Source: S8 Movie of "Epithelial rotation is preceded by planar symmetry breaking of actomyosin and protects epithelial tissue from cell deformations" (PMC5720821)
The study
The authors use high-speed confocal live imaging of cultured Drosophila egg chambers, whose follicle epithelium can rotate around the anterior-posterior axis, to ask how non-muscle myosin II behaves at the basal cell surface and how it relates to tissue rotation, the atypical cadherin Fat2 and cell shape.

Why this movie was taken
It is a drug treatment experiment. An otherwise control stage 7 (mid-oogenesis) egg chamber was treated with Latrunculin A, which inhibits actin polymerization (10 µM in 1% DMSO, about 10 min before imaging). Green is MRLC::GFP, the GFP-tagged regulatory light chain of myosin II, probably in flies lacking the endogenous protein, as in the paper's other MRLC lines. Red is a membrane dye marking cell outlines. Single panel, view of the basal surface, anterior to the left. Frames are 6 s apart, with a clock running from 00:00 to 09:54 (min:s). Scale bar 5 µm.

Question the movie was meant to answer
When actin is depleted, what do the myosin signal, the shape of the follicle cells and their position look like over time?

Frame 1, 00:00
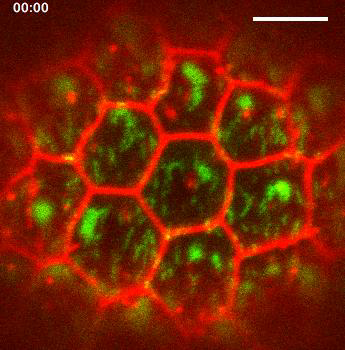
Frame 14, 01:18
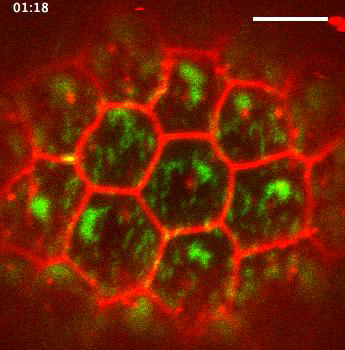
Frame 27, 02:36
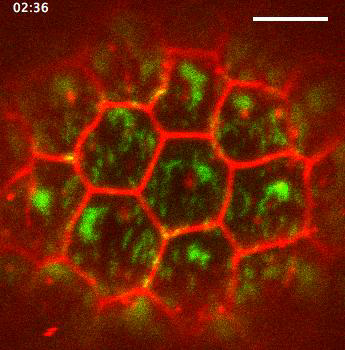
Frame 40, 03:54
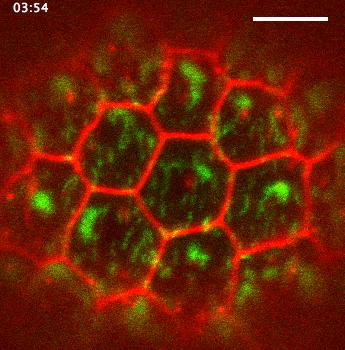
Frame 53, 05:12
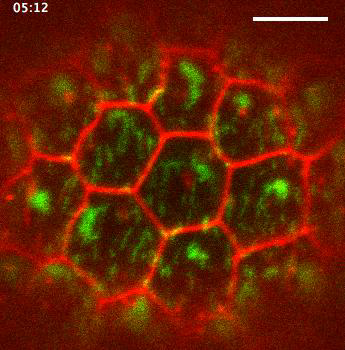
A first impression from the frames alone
Myosin aggregates keep a tissue-wide polarity in a stalled, Latrunculin-treated epithelium. In most cells the dense MRLC::GFP aggregate sits toward the same side along the axis perpendicular to anterior-posterior. It stays there for all 10 min although the tissue does not move and the finer myosin is disordered. If the aggregates are the displaced large dots of rotating cells, the cells keep a record of rotation direction that needs neither ongoing movement nor much actin turnover. Fat2-based polarity at the borders, stable basal microtubules or a basement membrane anchor could hold it.

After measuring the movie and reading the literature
Myosin clumps stay off-centre after actin drug
In one fly egg chamber stopped by an actin-blocking drug, the large myosin clumps sat off-centre toward the same side in eight to nine of nine cells for ten minutes, most simply because the earlier arrangement was frozen in place; which way the tissue had rotated before is not known.

What could not be tested comes first: the direction in which this chamber rotated before the drug, a second Latrunculin chamber, and any role for Fat2, microtubules or basement membrane. The claim therefore covers nine cells of one chamber.

In rotating stage 7 chambers each follicle cell carries a large myosin dot at its lagging side. In control S3 the tissue moves downward and the dots of six of six scored cells sit near the top, about 0.9 cell radii from the centre. The paper says that after Latrunculin A the dots 'no longer localize to the lagging end'.

The pixels qualify this. In S8 the aggregates are away from the edge but not randomly placed. Eight of nine cells at the start, and nine of nine later, hold the aggregate toward the image top, on average 0.40-0.47 radii from the centre, with no common anterior-posterior offset. In the six clearest cells it is six of six. Fine myosin and diffuse membrane dye show no such bias, and cells above and below the field centre are displaced the same way, which argues against curvature.

Some measurements weaken it. A first detector, which in two cells chose a near-central or border spot, gave seven of nine and p=0.17. Red puncta are nominally up in seven of nine cells, although their mean does not differ from zero, so a tilt affecting a deeper layer stays possible. Single cells deviate along the other axis.

Is this a memory? The simplest reading is a frozen remnant. The fine myosin pattern still correlates 0.76 with itself after nine minutes, against 0.37 after two in the control, and eight of nine aggregates move 0.16 µm or less along the up/down axis. An object that hardly moves needs no anchor to keep its side. How the clumps came inward before filming is unseen, and their identity with control dots is inferred. One paper read states that Fat2 polarity itself depends on migration. After about an hour in CK-666, clumps show no significant common side (3/7 up, then 2/7 up with R=0.54, p=0.13); the drug differs and a weak bias is not excluded.

For Latrunculin the paper plots only roundness and speed. I did not find the residual bias in the passages read; the nearest paper is the source itself.

Verdict: the observation is confirmed in this chamber and the memory reading is only partly supported. What is new is small: a qualification of the S8 legend, since the dots are displaced part-way with a side still shared. Filming one chamber before and after the drug would decide it.

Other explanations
1. Active maintenance by Fat2, microtubules or basement membrane (about 12%). For: Fat2 is polarised at the lagging membrane in a microtubule-dependent way, and microtubule growth predicts rotation direction. Against: nothing in the film requires a hold, since fine myosin is frozen too; Fat2 polarity is said to depend on migration (citing Barlan 2017). Untested.
2. Focal tilt or curvature (about 10%). For: blurred periphery; clumps may lie slightly apical; red puncta nominally up in 7/9; early radial component +0.16±0.10. Against: cells above the field centre (y 94-123, +0.54 to +0.61) and below it (y 242-273, +0.44 to +0.53) both go up; offset versus y r=-0.46, p=0.21; fine myosin and diffuse dye are unbiased. A uniform tilt affecting only a deeper structure remains possible.
3. Chance (about 8%). For: one chamber, correlated neighbours, detector-dependent significance (7/9, p=0.17). Against: p=0.0001-0.012 with the size-matched detector, and 6/6 in the clearest cells.
4. New drug-induced clumps following a geometric or organelle cue (about 5%). For: irregular clumps. Against: same side in cells of different shape.

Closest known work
Nearest: PMC5720821 (source, opened). Same movie; reports loss of lagging-end position and of movement. Left as new: a common side in 8/9 to 9/9 cells of that one chamber.
PMC9576270 (opened, passages): Fat2 at trailing edges polarises WAVE; states that Fat2 polarity depends on migration; uses CK-666-stalled epithelia. No myosin dots in the passages read.
PMC12424739 (opened, passages): Fat2 and rotation onset; no match for Latrunculin, CK-666, washout or memory.
PMC7961075 (opened, passages): review; no myosin side kept after a stall in the passages read.
PMC11829772 (opened, passages): Fat2 WIRS mutants; no match on Latrunculin or MRLC.
PMC7157587 (could not be opened): its title says basement membrane fibrils provide a memory for F-actin planar polarisation; a lead only.

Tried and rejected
First brightest-patch detector (S8 7/9 up, R=0.44, p=0.17; S3 7/10 up, R=0.42, p=0.17) replaced because it caught border spots or neighbouring cells' dots; S3 was cut from 10 to 6 cells for the final measure. S9 frames after about 70 not used (registration failed). Radial displacement, position trend and uneven signal were tested and did not explain the bias; uniform tilt of a deeper layer could not be tested. S7 not measurable.

